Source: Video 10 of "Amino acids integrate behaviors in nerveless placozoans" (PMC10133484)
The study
The authors film Trichoplax adhaerens (Grell's strain H1), a flat animal without neurons or muscles, for hours in small dishes, and test how amino acids, GABA and ATP affect its crawling and feeding. From earlier work, Trichoplax feeds by pausing on algae or bacteria and digesting them outside the body.

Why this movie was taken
It compares animals on a food biofilm of cyanobacteria (Oscillatoria) in a control period and after 6 hours in 0.3 mM GABA. It is a camera time-lapse with no fluorescent marker: the glass dish (52 mm) stands on a black background and is lit from the sides, so objects look light on dark. Frames were taken every 10 or 30 s (which is not stated); playback is 600X, magnification 10X. There is no clock, label or scale bar. The frame where control changes to GABA is not given, nor is the nature of the bright round white spots.

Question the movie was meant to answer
Does GABA change how the animals feed and move on the biofilm, and if so, how?

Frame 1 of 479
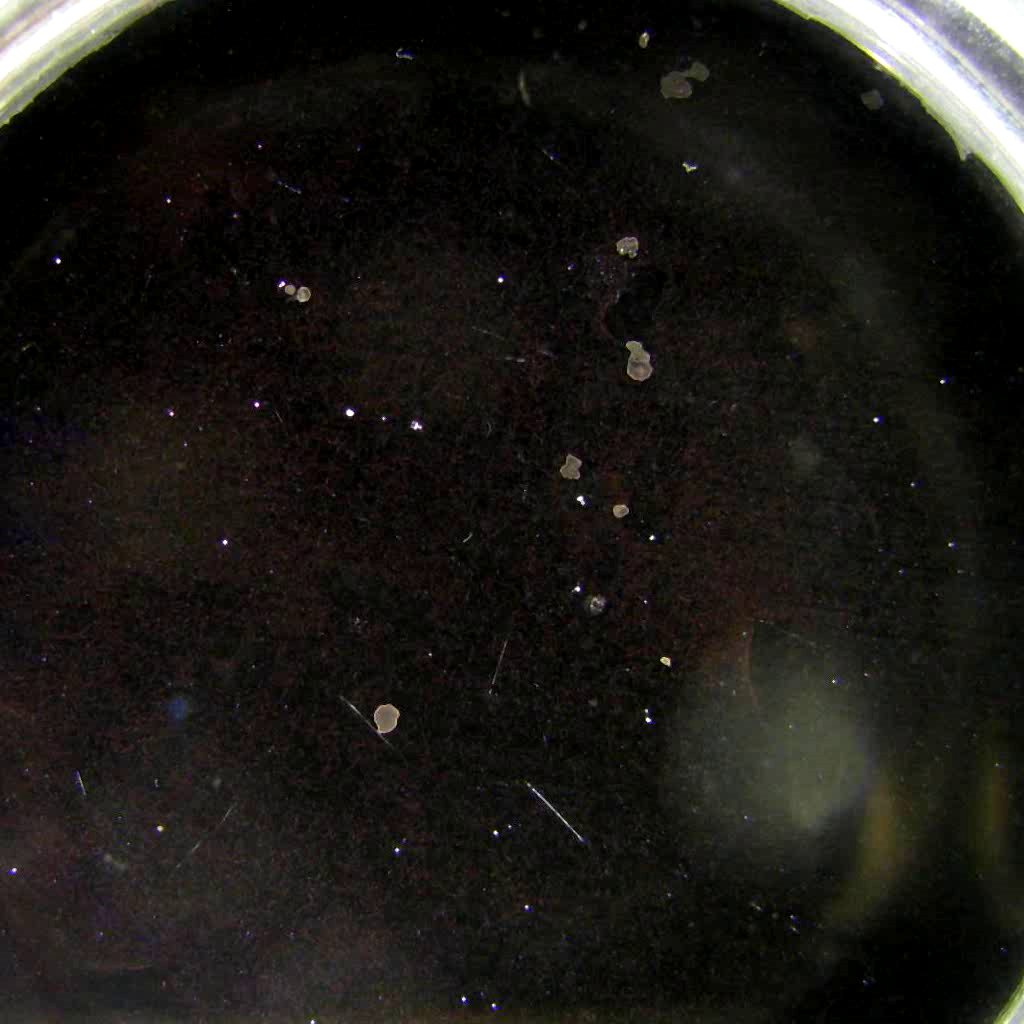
About thirteen *Trichoplax*, several of them small, lie scattered over a cyanobacterial biofilm, each a thin sheet of cells with no mouth, gut, nerves or muscles. From other work, cilia on the lower epithelium glide the animal along, while contractions of epithelial cells, and probably of the fiber cells between the two layers, reshape it. On food, the cilia slow or stop, lipophil cells of the lower epithelium release digestive contents, and neighbouring cells absorb the products beneath the body. Secretory cells are thought to coordinate this with peptides and small transmitters, so added GABA tests whether such a chemical signal can shift the balance between gliding, pausing and feeding.

The animals are presumably in the control period, though the switch is unmarked. Their outlines range from compact discs to lobed or waisted sheets, consistent with bodies without a fixed axis; the waisted ones could be turning, dividing or two animals touching. The biofilm shows only as a faint, grainy haze. Next to one waisted animal, a darker patch with a curved edge is probably film already grazed away, although an original gap would look the same. One frame cannot separate gliding from paused animals, and the small bright spots remain unidentified.

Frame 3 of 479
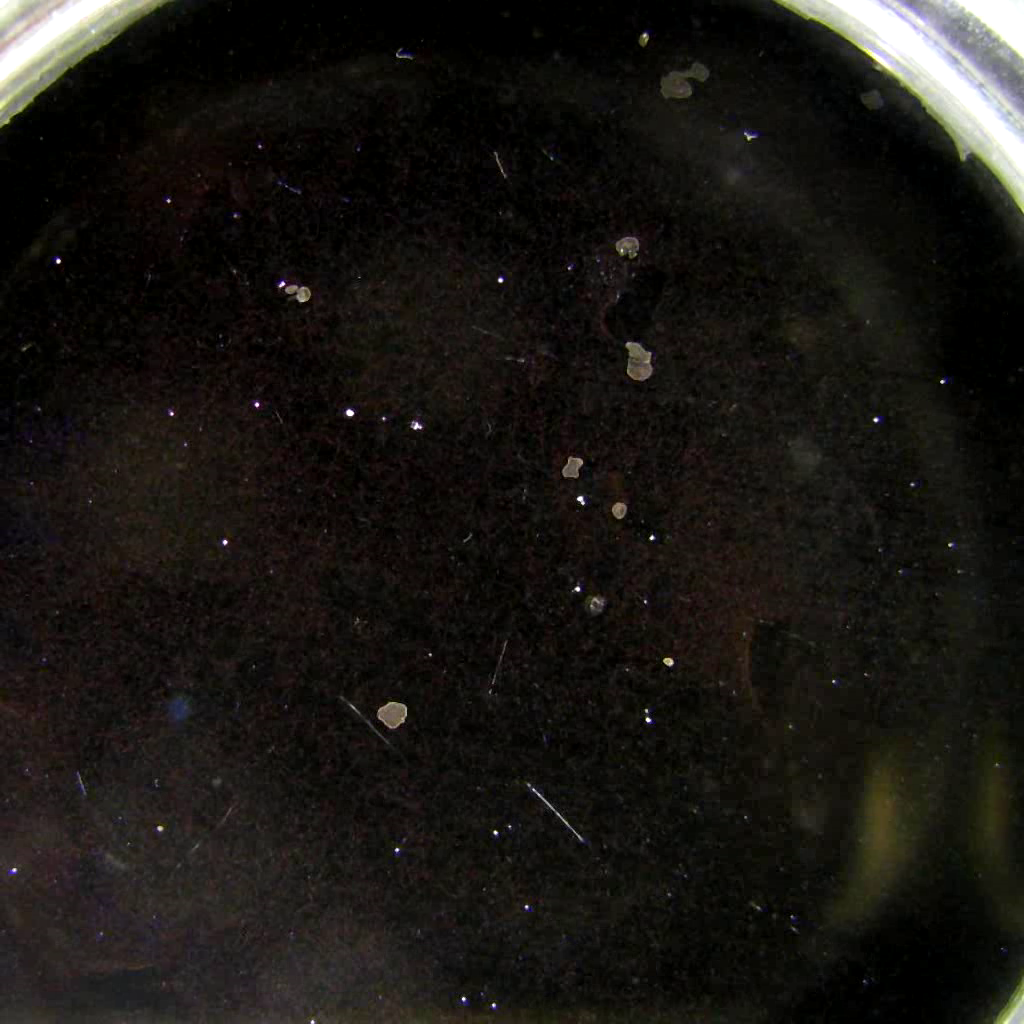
The animals already differ in what they are doing. The large isolated one shifts by about a quarter of its width and broadens into a more lobed outline, so it is probably gliding on its cilia while different parts of its margin pull or extend. With no nervous system, each region's cilia and contractile cells probably act semi-independently, so the body stretches as it moves. The waisted animal in the centre creeps only slightly while its waist deepens, and its small neighbour rounds up almost in place.

The waisted pair beside the darker patch alters its outline but stays put, and the animal above the patch barely changes. Both could be paused to feed, though digestion cannot be seen and this interval is at most about a minute. The patch's border has not moved, so no grazing is visible yet. The fading diffuse glow is probably a reflection, not loss of biofilm.

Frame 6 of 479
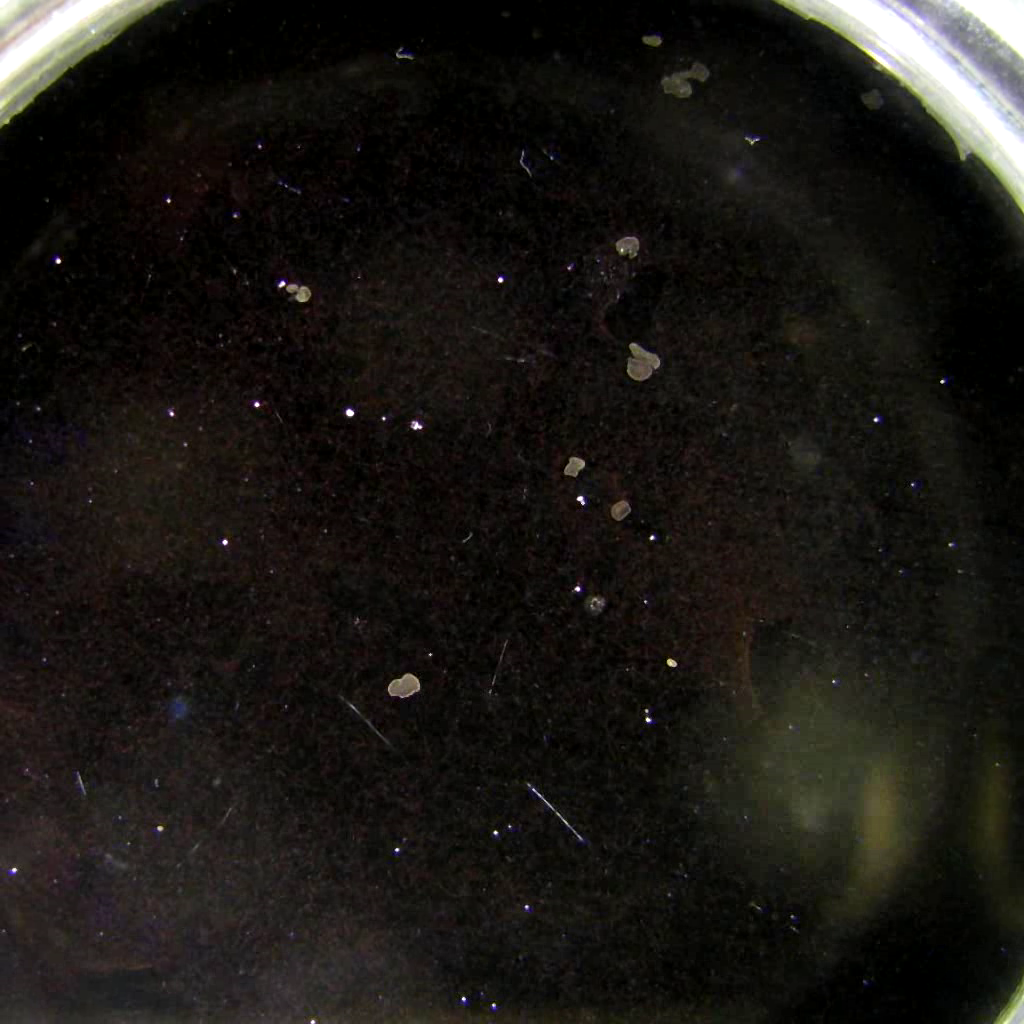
The large isolated animal glides a full body width in three frames at a steady pace, confirming the earlier guess that it was travelling. Even progress suggests that its ventral cilia beat continuously with a shared bias in direction. It stays compact for most of the run, then becomes two-lobed; that late waist is probably uneven contraction or pulling within the sheet, and is no evidence of division.

The small central animal does the opposite: it stays exactly in place while its area grows by about a third. From other work, the body typically expands as a feeding pause begins and the cilia stop (PMC4558020), so it may be settling on food. In the pair near the darker patch, the lower lobe holds its place while the upper swings around it, and a seam now shows between them. Two touching animals fit best, although a folded or dividing one remains possible. The animal above the patch mostly reshapes locally, as expected if cilia are largely arrested while the epithelium still contracts. A bright, compact body near the dish rim widens slightly, probably a contracted animal beginning to flatten. The patch's border still shows no grazing.

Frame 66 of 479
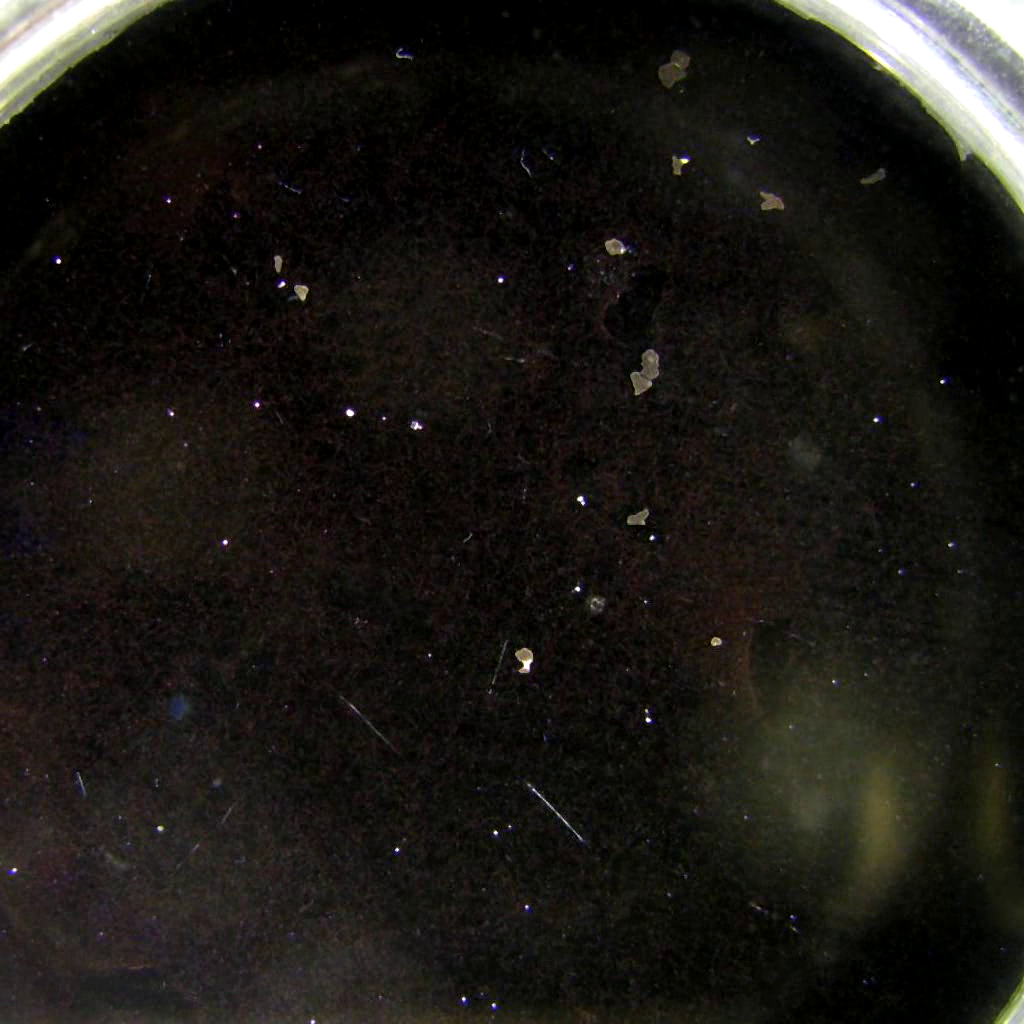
The animals on the film repeat a cycle: they spread, hold still as a broad sheet, then shrink before moving or spreading again. The animal above the patch shows it best, shrinking by about a third near frames 21, 44 and 66 and regaining its full area each time almost without travelling. From other work, the body expands as a feeding pause begins, most cilia stop, and it constricts as the pause ends (PMC4558020), so these are probably feeding cycles, about 23 frames long (4 or 12 minutes). The small central animal cycles likewise before leaving. The large animal glides, holds a broad disc for about ten frames, contracts and moves on; the film it uncovers is slightly dimmer than before, as grazing would leave it. It ends contracted with one very bright part, probably folded tissue.

The waisted pair by the patch was two animals, not one dividing. The upper one draws out into a bar, detaches and glides off, while its partner stays. The more lobed central animal then glides up to that partner and touches it. Contact is therefore temporary; whether chemical cues or shared food drew them together is unclear. Since this is presumably control, isolated stops cannot by themselves reveal a GABA effect.

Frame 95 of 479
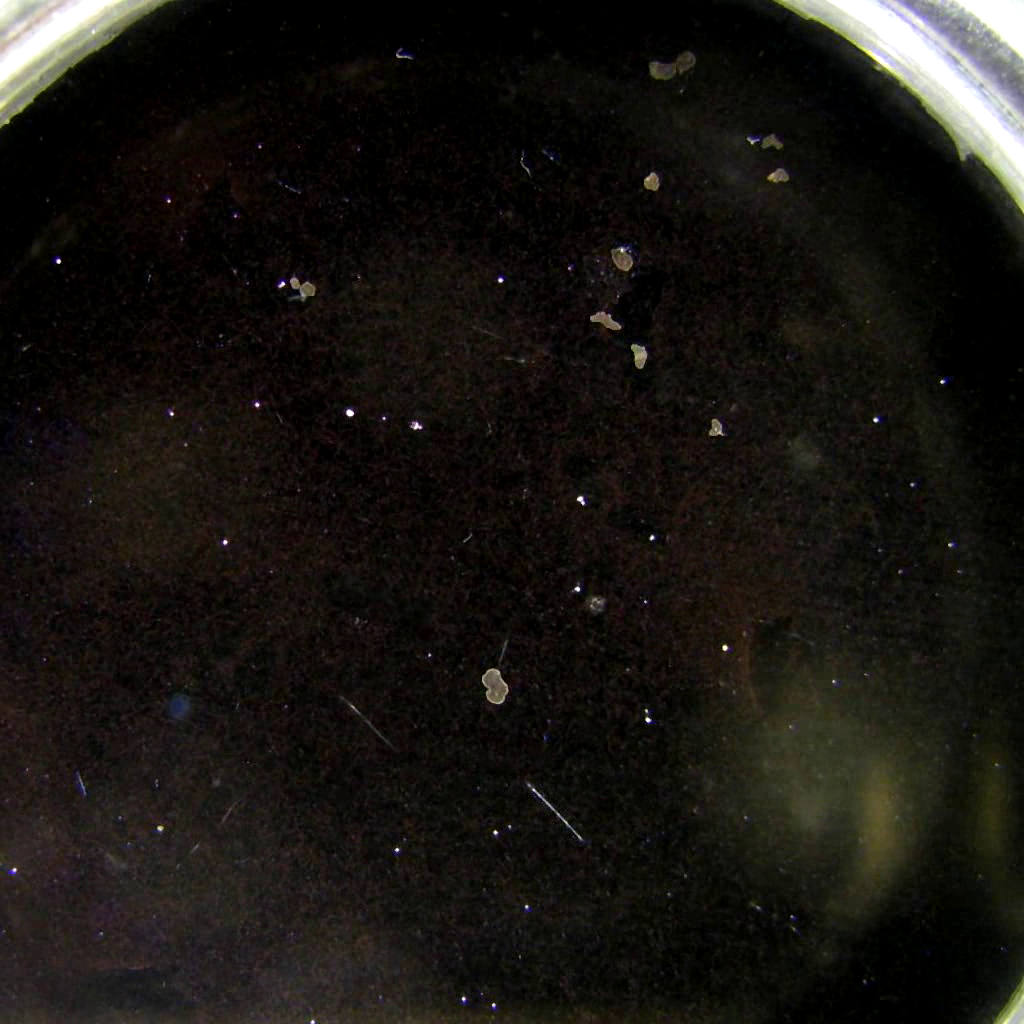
The animals cycle between contracting, spreading and gliding, each on its own schedule. The large isolated one crumples into a very bright, narrow body, then unfolds through a curved bar into a broad two-lobed sheet, having moved only about a body length. Such rapid recovery fits epithelial contraction and folding, not injury or growth. The tiny animal instead stretches thin and then draws up into a bright round spot, so some of the unidentified spots could be contracted animals, though most never move.

The animal above the patch completes another cycle: it spreads to full area, holds still, shrinks by a third near frame 90, about 23 frames after its last contraction, and begins to spread again. This regularity supports repeated feeding pauses on one spot, although digestion itself is not visible.

The pair below the darker patch narrow together, slide past each other, shift toward its edge and separate, so this contact too was temporary. The central animal glides steadily away, while two small ones far from the patch come together. Near the rim, one animal travels to the edge and comes back, probably by redirecting its cilia, since the body has no fixed front. The patch's old border has not moved.

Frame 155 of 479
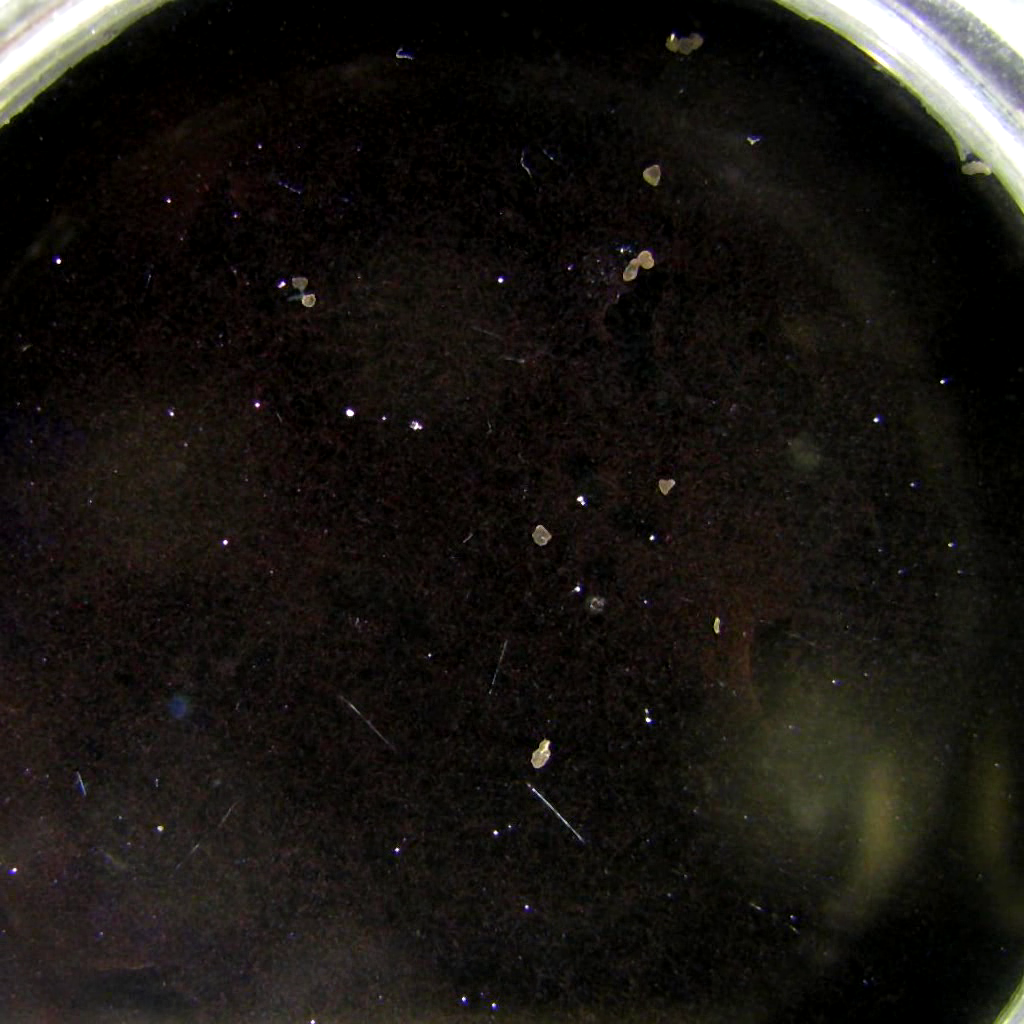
Feeding-like cycles and travel continue side by side, and the film now shows what long stays leave behind. Where the pair had rested below the patch, a dark tongue of film is uncovered, about a third as bright as the film around it; their stay hid its earlier state, so this alone is not proof of grazing. The place the large animal leaves after holding a broad sheet had been in view beforehand, though, and is dimmer afterwards. It loses film where the animal stood still, fitting digestion from below.

One patch animal draws into an intensely bright spot, opens again, glides past the patch and settles against the animal above it. Another near the rim stays balled up longer, then stretches and glides to the dish edge; its former neighbour probably joins the animals farther along the rim. The tiny animal also opens from a spot into a thin strip. Such reversibility fits contraction that folds the sheet, rather than damage.

The animal between the patch and the rim barely moves but is not idle: it tightens and re-spreads near frames 114 and 134. The animal above the patch shrinks again near 112. The large one stretches into a bar, re-spreads, holds and crumples, advancing about two body lengths. The other animal from the patch glides steadily away.

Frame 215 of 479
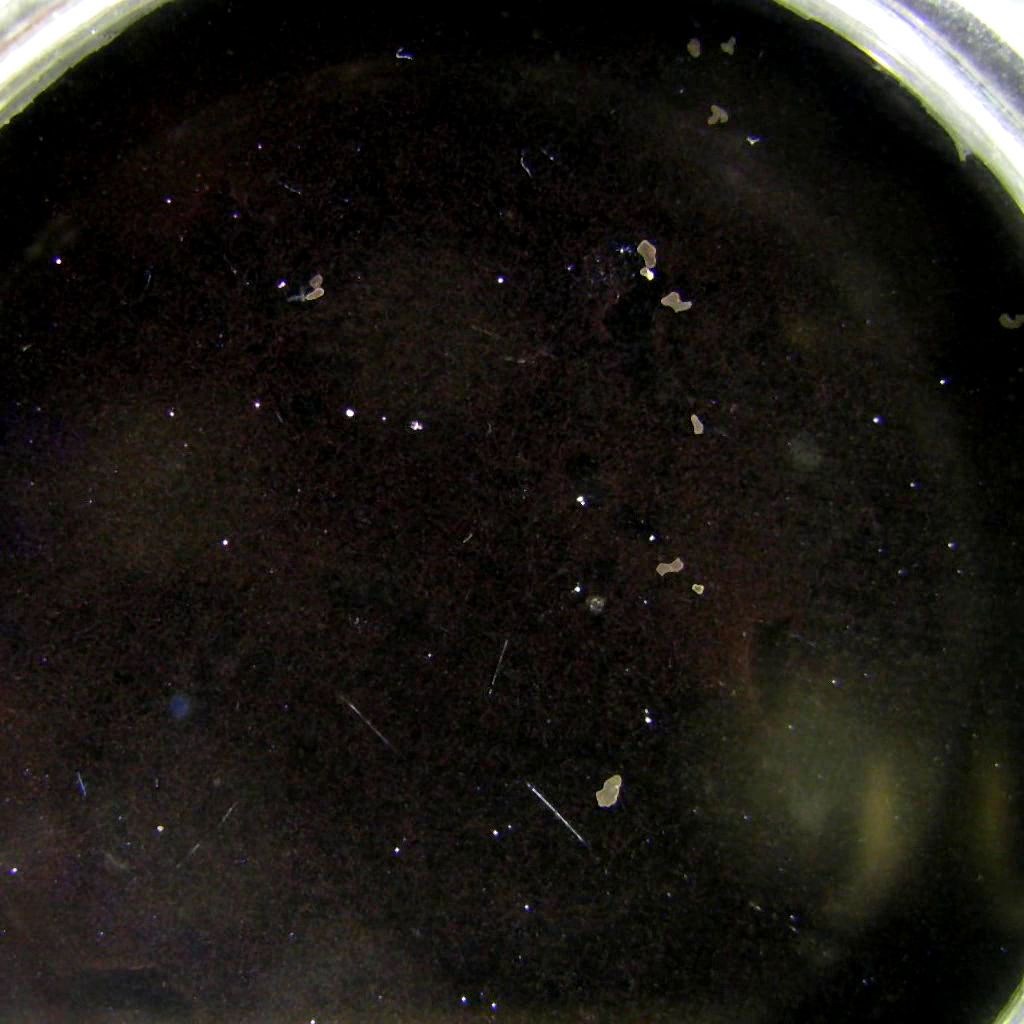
A long stay ends and leaves its mark in the food. The animal between the patch and the rim tightens, re-spreads and holds still once more before a traveller from the rim cluster comes alongside. Then one of the two glides rimward and the other joins the pair at the patch; which is which is unclear. The vacated film, as bright as its surroundings before the animal settled, is now only about half as bright, so the film was lost where and while an animal cycled in place. That supports reading these cycles as feeding, though digestion itself is unseen.

At the patch, the touching pair's joint outline swells and shrinks about every 20 frames (3 or 10 minutes). One animal then balls into a bright spot and another comes to lie just beyond the dark area, so residence there turns over.

The central animal, which had come from the patch, contracts to a bright spot, reopens and stretches out beside the tiny one. A second traveller, which left the centre earlier, curves back toward the patch, suggesting its cilia re-aim rather than hold one heading; what steers it is a guess. The large one alternates broad, still phases with narrower, gliding ones. Schedules remain unsynchronised, so no switch to GABA is evident.

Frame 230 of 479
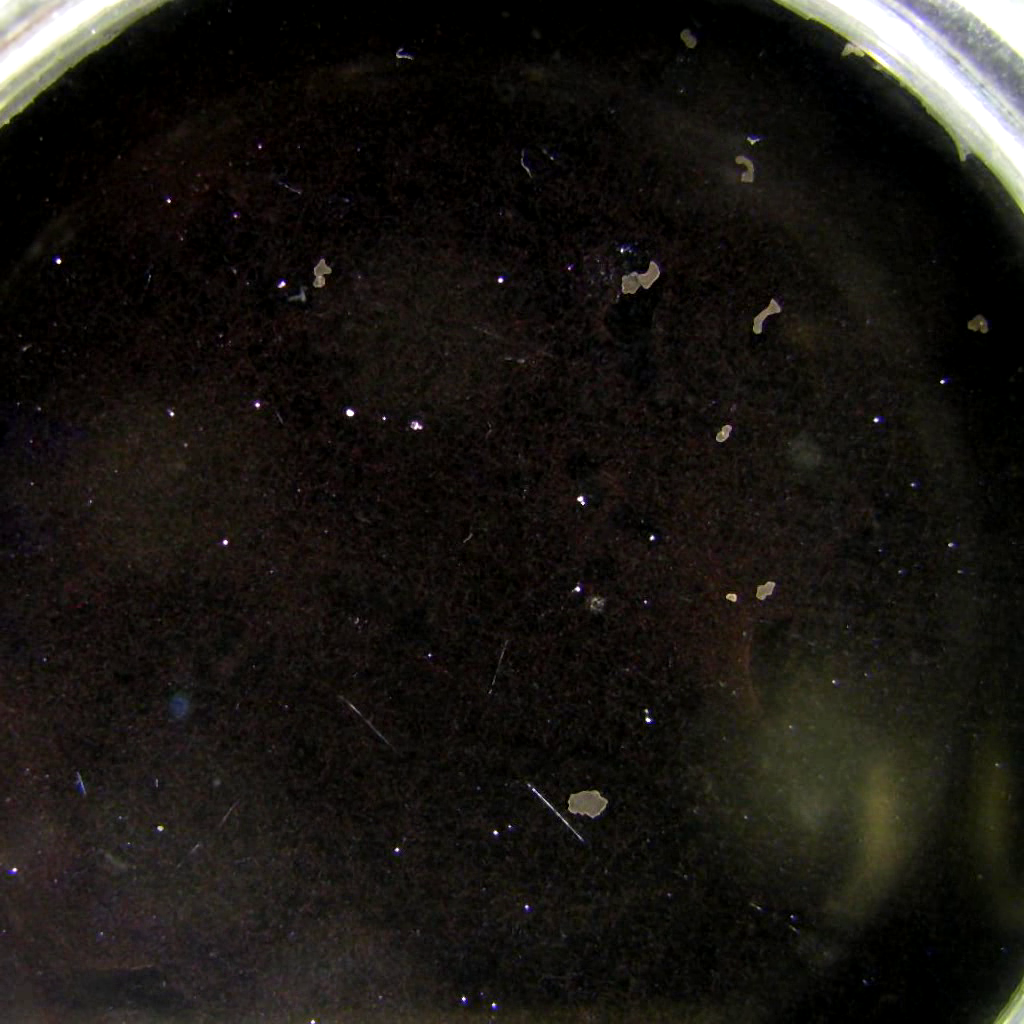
The animals behave as independent agents, some spreading and staying while others leave. At the patch, the one that had balled into a bright spot begins to reopen at once and flattens into a sheet over about ten frames (2 or 5 minutes). It and its partner separate briefly, then touch again at the film edge, so this full contraction was reversible and did not drive the animal off. The third glides about three body lengths away, bending and stretching as it goes, probably because ciliary thrust and contraction vary across its sheet.

The large animal flattens into a broad disc and then holds its place for the last several frames, the spread, motionless phase of the cycle it has repeated since the start. The central animal overtakes the tiny one, which stays more contracted. The rim group disperses: one animal stays, one reaches the glass and one glides inward.

The old edge of the patch does not move in this short interval, and this mixture of pausing and travel still gives no sign of a shared response to GABA.

